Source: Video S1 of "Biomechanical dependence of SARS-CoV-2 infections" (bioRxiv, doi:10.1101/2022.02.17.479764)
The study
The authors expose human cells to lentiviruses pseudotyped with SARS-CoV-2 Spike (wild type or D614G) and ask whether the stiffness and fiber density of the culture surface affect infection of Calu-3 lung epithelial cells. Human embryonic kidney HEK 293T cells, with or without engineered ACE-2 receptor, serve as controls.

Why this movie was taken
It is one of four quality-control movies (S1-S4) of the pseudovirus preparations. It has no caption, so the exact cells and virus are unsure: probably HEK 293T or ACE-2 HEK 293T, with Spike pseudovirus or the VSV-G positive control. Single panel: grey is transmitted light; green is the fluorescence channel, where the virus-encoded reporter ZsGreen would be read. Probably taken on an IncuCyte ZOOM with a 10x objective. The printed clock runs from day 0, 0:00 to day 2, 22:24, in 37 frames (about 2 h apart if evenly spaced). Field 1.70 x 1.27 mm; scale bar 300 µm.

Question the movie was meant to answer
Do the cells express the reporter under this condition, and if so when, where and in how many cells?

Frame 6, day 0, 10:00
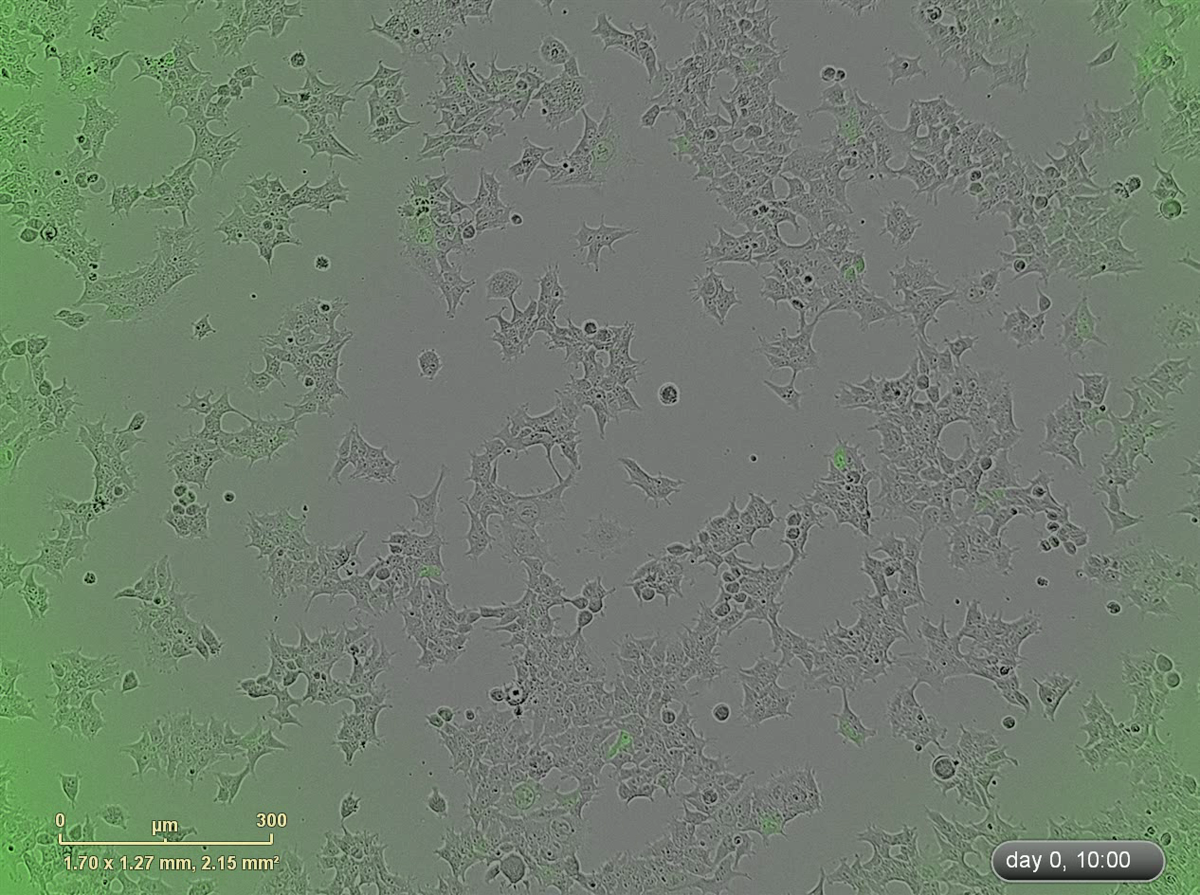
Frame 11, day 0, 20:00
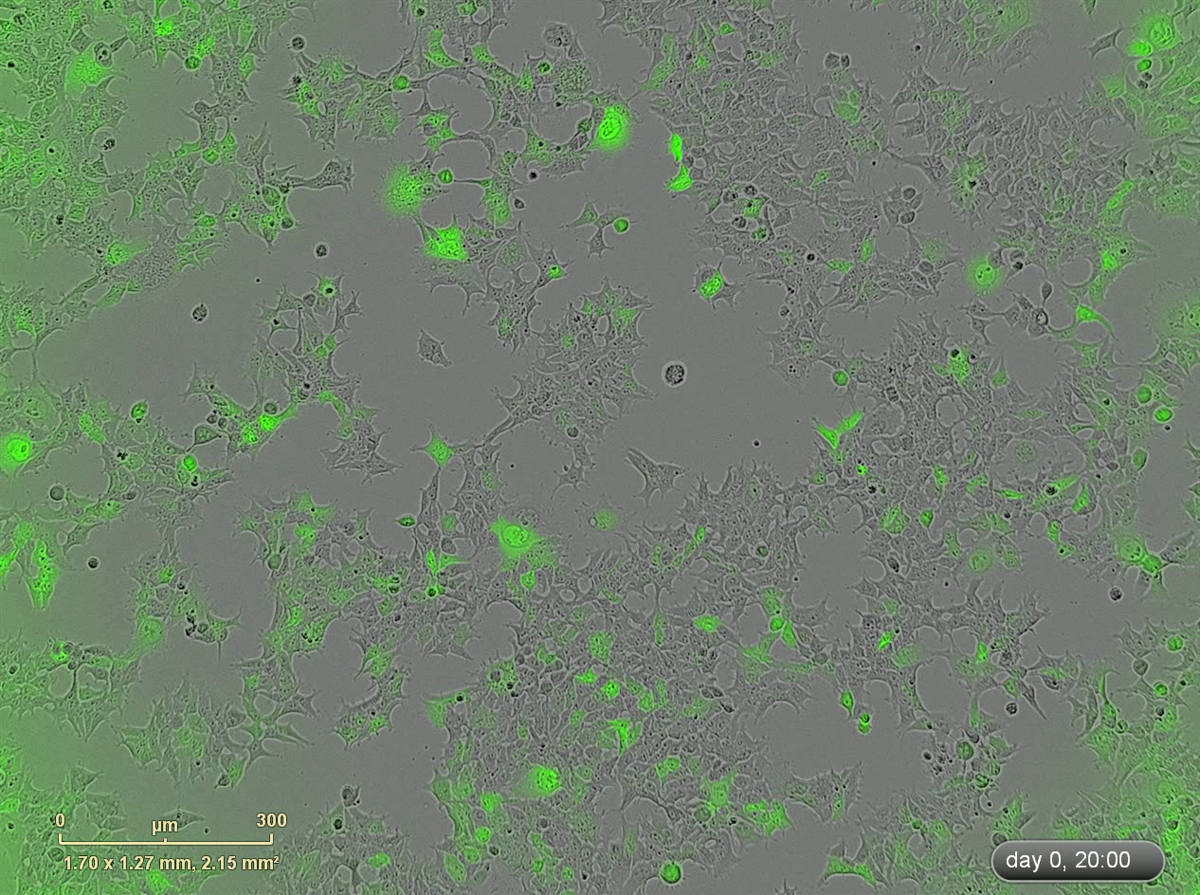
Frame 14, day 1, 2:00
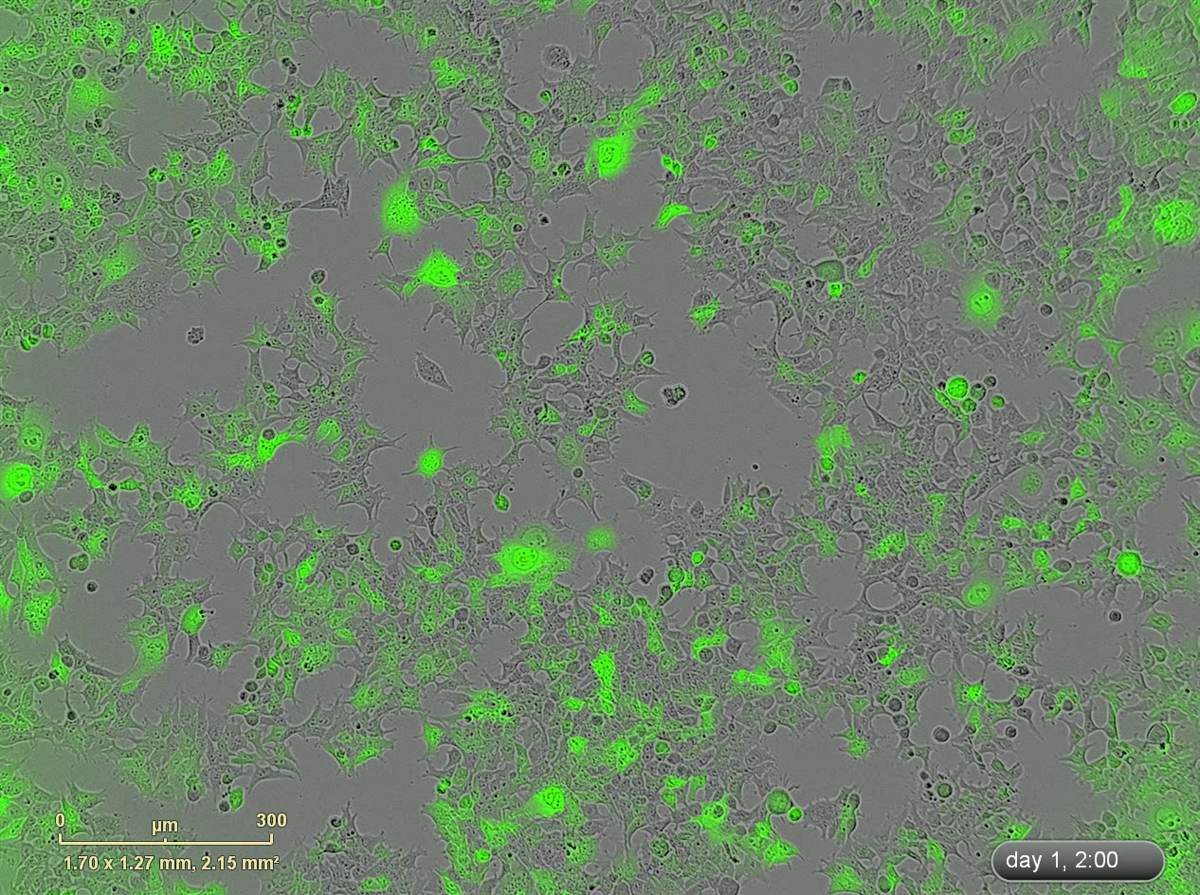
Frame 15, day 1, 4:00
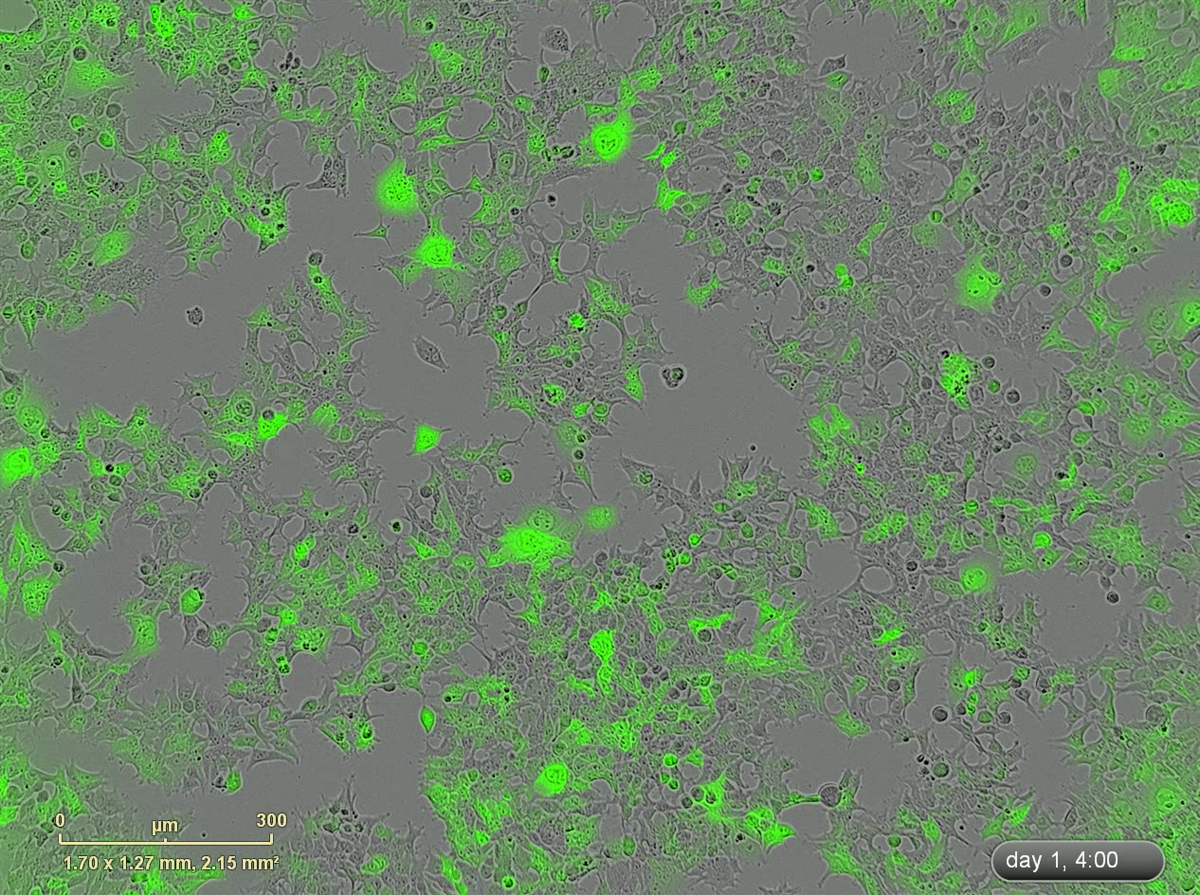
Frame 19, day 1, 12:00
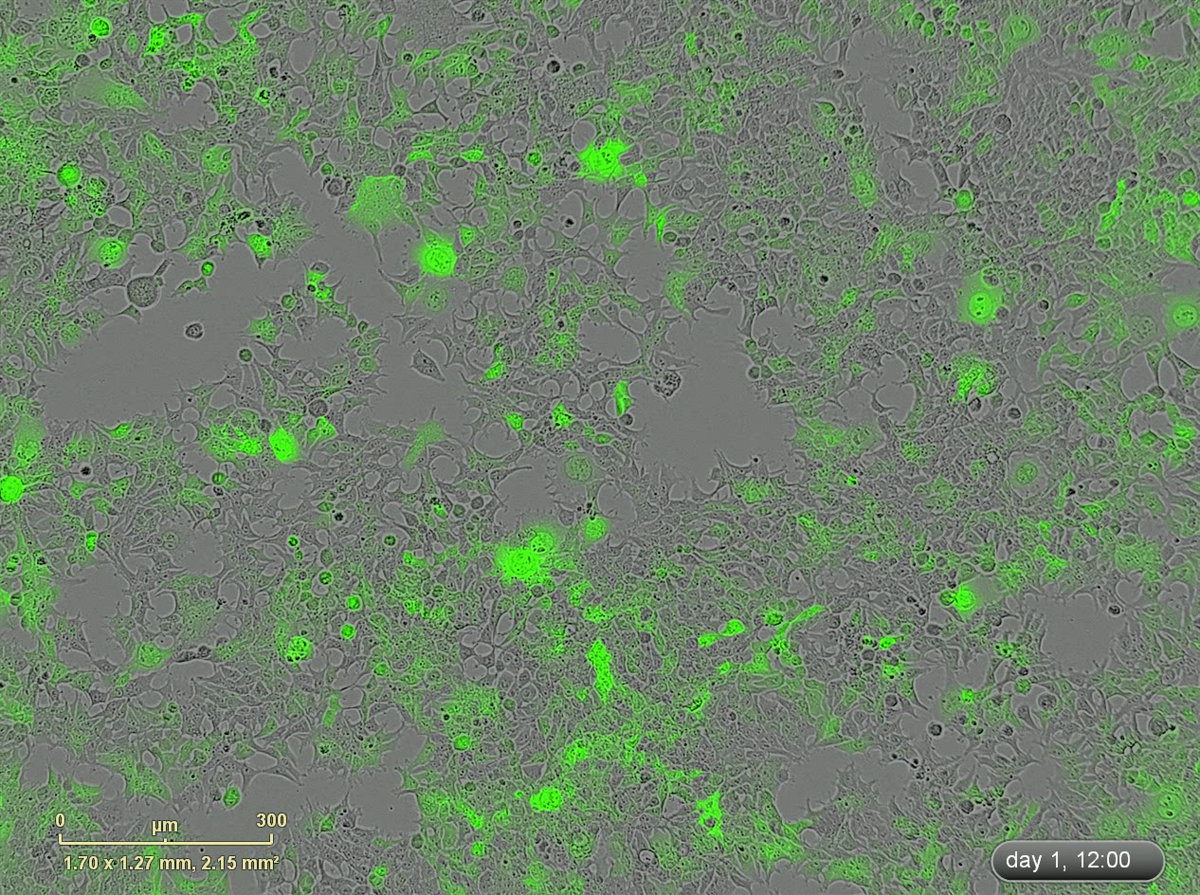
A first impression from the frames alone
Giant positive cells repeatedly round, bleb and respread without visible daughters. Seen, from the notes and sheets: one cell rounds at 8 h, blebs at 10 h and respreads; it rounds again at 32 h, blebs at 34 h and is one wide sheet by 36 h, about 24 h later. Its neighbour rounds at 42 h, blebs at 44 h and is wide and dim by 46 h. Established: cells round for mitosis and often bleb on exit, and mitosis without cytokinesis makes a cell polyploid. Inference: these cells may keep a near-normal cycle clock while failing to separate, so the reporter stays in one body. Repeated stress contraction or re-fusion of daughters could look similar. One repeat in one cell does not establish a period.

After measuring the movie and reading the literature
Some giant cells start dividing without splitting
In a culture of human kidney-derived cells, a few unusually large cells round up as if to divide and flatten again as one body, two of them twice within about a day, and one cell in the uninfected-looking control movie seems to do the same, so a visible virus reporter is probably not required.

What cannot be tested comes first: there is no DNA or membrane label, no mock-treated movie, and only one frame per 2 h. Mitosis, ploidy and cause are inferences.

What is seen is real. Cell A rounds at 8 h, blebs, and flattens as one body; it rounds again at 32 h, blebs at 34 h and is one sheet at 36 h. The 'neighbour' is a dim cell, C, that rounds at 42 h, blebs and spreads by 46 h. Following seven giants in the field, five round and two of the brightest never do. Of seven roundings with a visible outcome, six end as one body. The seventh, reporter-dark E, has a large cell beside it afterwards that could be a daughter.

Is it mitosis? For A and C, probably. A holds plate-like bands at 8 h. In A's second round and in C, a large disc nucleus is present before and scattered dots afterwards. Neighbours show plates and daughter pairs at this sampling. For D and F the case is weaker: their texture is the same before and after and no blebbing was caught.

Is it periodic? A repeats after 24 h and F after 20-22 h (2 of 7 giants). D enters again after 46-48 h, against a common clock, and the movie ends before its outcome; the last frame is a duplicate. No period is established. Nor is reporter retention: A's summed green falls 24% across the second round, with saturation.

Is infection needed? One giant in S4, described by the paper as lacking ACE-2 and uninfected, rounds for at least 6 h; a sheet of scattered dots follows, though identity across one frame is uncertain. A dark cell in S2 rounds and flattens but may merely contract. So a visible reporter is probably not required, on one good and one weak cell. Whether virus, Spike fusion or polybrene changes the frequency is untested.

The paper uses these movies as infection controls and the searches found no mention of this; Figure 1 is end-point and Figure 4 is ACE-2 staining. Repeated endomitosis in giant cells is already filmed with labelled chromosomes in ovarian cancer cells (PMC9957731), and slippage and failed cytokinesis in two other lines (PMC6721694). What remains is a new unlabelled example in kidney-derived cells, of modest interest. Histone and membrane labels filmed every 5 min, with mock-treated wells, would decide it.

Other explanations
1. Furrowing then regression, or re-fusion of daughters between frames (~0.35 as the route within the best explanation): A at f6 has two smooth domes and a blebbing mass. Against: no lobes caught in F f15-16. 2. Non-mitotic contraction or reversible blebbing: ~0.15 for A and C, ~0.3 for D and F, higher for the S2 cell. For: unchanged texture in D, F and S2, no DNA marker. Against: bands in A, nuclear change in A, C and S4. 3. Spike-driven fusion as origin of some giants, ~0.2: large cells are visible at frame 3 and one in S4 without ACE-2, but they were not counted and the clock's relation to virus addition is unknown. 4. A missed daughter: ~0.1 for A and F, ~0.4 for E. 5. Polybrene or vector effect, ~0.15: polybrene is in the Methods; cannot be tested. 6. Focus, jump or splice artefact, <0.02.

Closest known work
Nearest, passages read: PMC9957731. Polyploid giant ovarian cancer cells with H2B and tubulin labels pass twice through restitution multipolar endomitosis (4.25 and 7.5 h long) and end with pleomorphic nuclei and micronuclei. Same: repeated mitotic entry without division. Different: cancer organoid-derived cells, labelled chromosomes. PMC6721694, passages read: mitotic slippage, cytokinesis failure and fusion after heat in MGC-803 and MCF-7, rare slippage in controls. Different: cells, stress. PMC8530504, passages read: micronuclei in Spike/ACE2 syncytia; origin by fusion, no repeated rounding in those passages. Abstract only: PMC11090133, hepatocyte endomitosis with late cytokinetic regression; PMC5177773, giant cell cycle after paclitaxel; PMC13672370, slippage and unstable nuclei. Left as new: only that it is seen, unlabelled, in HEK 293T-lineage cells in a pseudovirus control; searches in checks returned no such report, which is not proof of absence.

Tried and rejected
Halo-radius fit failed for A f5 and D f12 (4 px); those sizes are not used. The ring detector also picks scale-bar text, gaps and clumps, so no frequency per movie is given and S1 and S4 rates are not compared. Its median object (~11 um) is mostly debris and is no mitotic size reference. Candidates without clear outcome dropped: (779,802), (929,751), (302,624), (535,527). Green conservation in A was inconclusive. Withdrawn on recheck: that E certainly stays undivided, that giants were present before virus, and that reporter pooling biases infection scores; none was tested.

